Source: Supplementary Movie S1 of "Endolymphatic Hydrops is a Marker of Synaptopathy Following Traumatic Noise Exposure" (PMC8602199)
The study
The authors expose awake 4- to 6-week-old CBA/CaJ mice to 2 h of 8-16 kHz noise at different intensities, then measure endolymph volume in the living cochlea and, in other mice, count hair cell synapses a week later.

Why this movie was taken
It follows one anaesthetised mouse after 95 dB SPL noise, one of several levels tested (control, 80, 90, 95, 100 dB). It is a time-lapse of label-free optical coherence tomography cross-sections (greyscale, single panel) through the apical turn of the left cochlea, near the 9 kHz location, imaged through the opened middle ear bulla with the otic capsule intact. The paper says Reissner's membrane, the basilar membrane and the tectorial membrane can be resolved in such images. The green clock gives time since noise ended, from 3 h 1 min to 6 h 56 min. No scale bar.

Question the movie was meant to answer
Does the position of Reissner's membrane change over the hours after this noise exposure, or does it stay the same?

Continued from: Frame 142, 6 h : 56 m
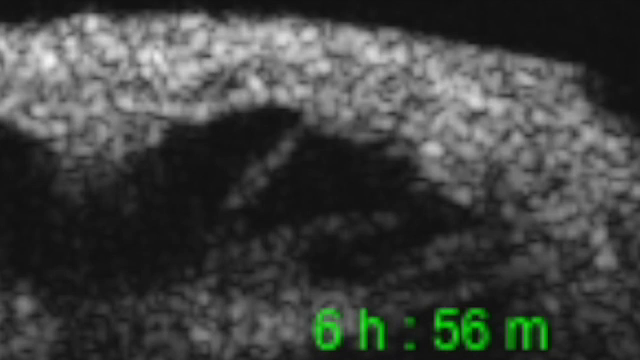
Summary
The cochlea's apical turn separates K⁺-rich endolymph in scala media from perilymph in scala vestibuli, with the thin, compliant Reissner's membrane between them. From other work, the stria vascularis secretes K⁺ into endolymph and hair-cell currents help remove it. If strong noise upsets that balance, K⁺ retention can draw in water and bulge the membrane toward scala vestibuli.

Here, the membrane ran nearly straight throughout, with at most a very slight curve toward scala vestibuli. Shallow bows came and went in single images (around 4 h 1 min, 4 h 51 min and 5 h 16 to 5 h 31 min), with straighter courses at 4 h 56 min, 5 h 56 min and 6 h 56 min. None of the bows grew. Averaged over 20 minutes, the membrane's position relative to the bone stayed within about 6% of its span, and scala media showed no trend in size. The slice clearly changed at 4 h 41 min, returned at 4 h 46 min, and changed again around 4 h 51 min and at 6 h 46 min; most other steps kept nearly the same slice. Gaps in the membrane recovered, which makes a tear unlikely. The presumed tectorial membrane kept its position over a dark pocket, probably the inner sulcus. Other work puts the half-time of water turnover at about 8 minutes and of K⁺ at about 55 minutes (PMC4081528), so four hours of steady position suggests that water and ion entry matched removal.

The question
Reissner's membrane stays in essentially the same position between 3 and 7 h after this noise exposure. The ragged line at 4 h 11 min and the bow at 4 h 51 min did not last, and no sustained displacement followed. The study's other recording, whose noise level is not printed, shows what a positive result looks like: the membrane is already arched at 3 h, and its upper part then moves about a third of its span farther into scala vestibuli. The present movie answers clearly that no large or progressive displacement occurred in this mouse. It answers only partly whether the noise affected endolymph: there is no pre-noise image, so brief early swelling or small, stable hydrops could be missed. One animal at a likely 95 dB cannot establish a threshold.

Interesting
First, Reissner's membrane changes its beading between images while the bone, and the equally dim tectorial membrane, keep their fine patterns. Most of the brief bows therefore cannot be blamed on a new slice. Motion inside live cells is known to vary speckle in other tissue (PMC8363479), and this two-cell sheet may show the same, whereas the acellular tectorial membrane would not; tiny movements of a slack sheet, or its weak signal, would also do it (low confidence in which). Rapid repeated imaging at one fixed line, with respiratory and blood-pressure recording and again after death, would separate these.

Second, a weakly scattering streak recurs in the otic capsule above scala vestibuli, beside a brighter inner lining, through all four hours. It may be a vascular or marrow space, or a boundary between bone layers. I am fairly sure it is structural and unsure what it is. Micro-CT, OCT angiography and histology of the same ear would tell.

Third, both fluids stayed dark and steady in brightness, without obvious scattering clumps, which argues against gross bleeding or heavy cell debris (moderate confidence). Sparse leukocytes or protein leakage would be missed. Fluid sampling, a vascular tracer and CD45 staining could test for them.

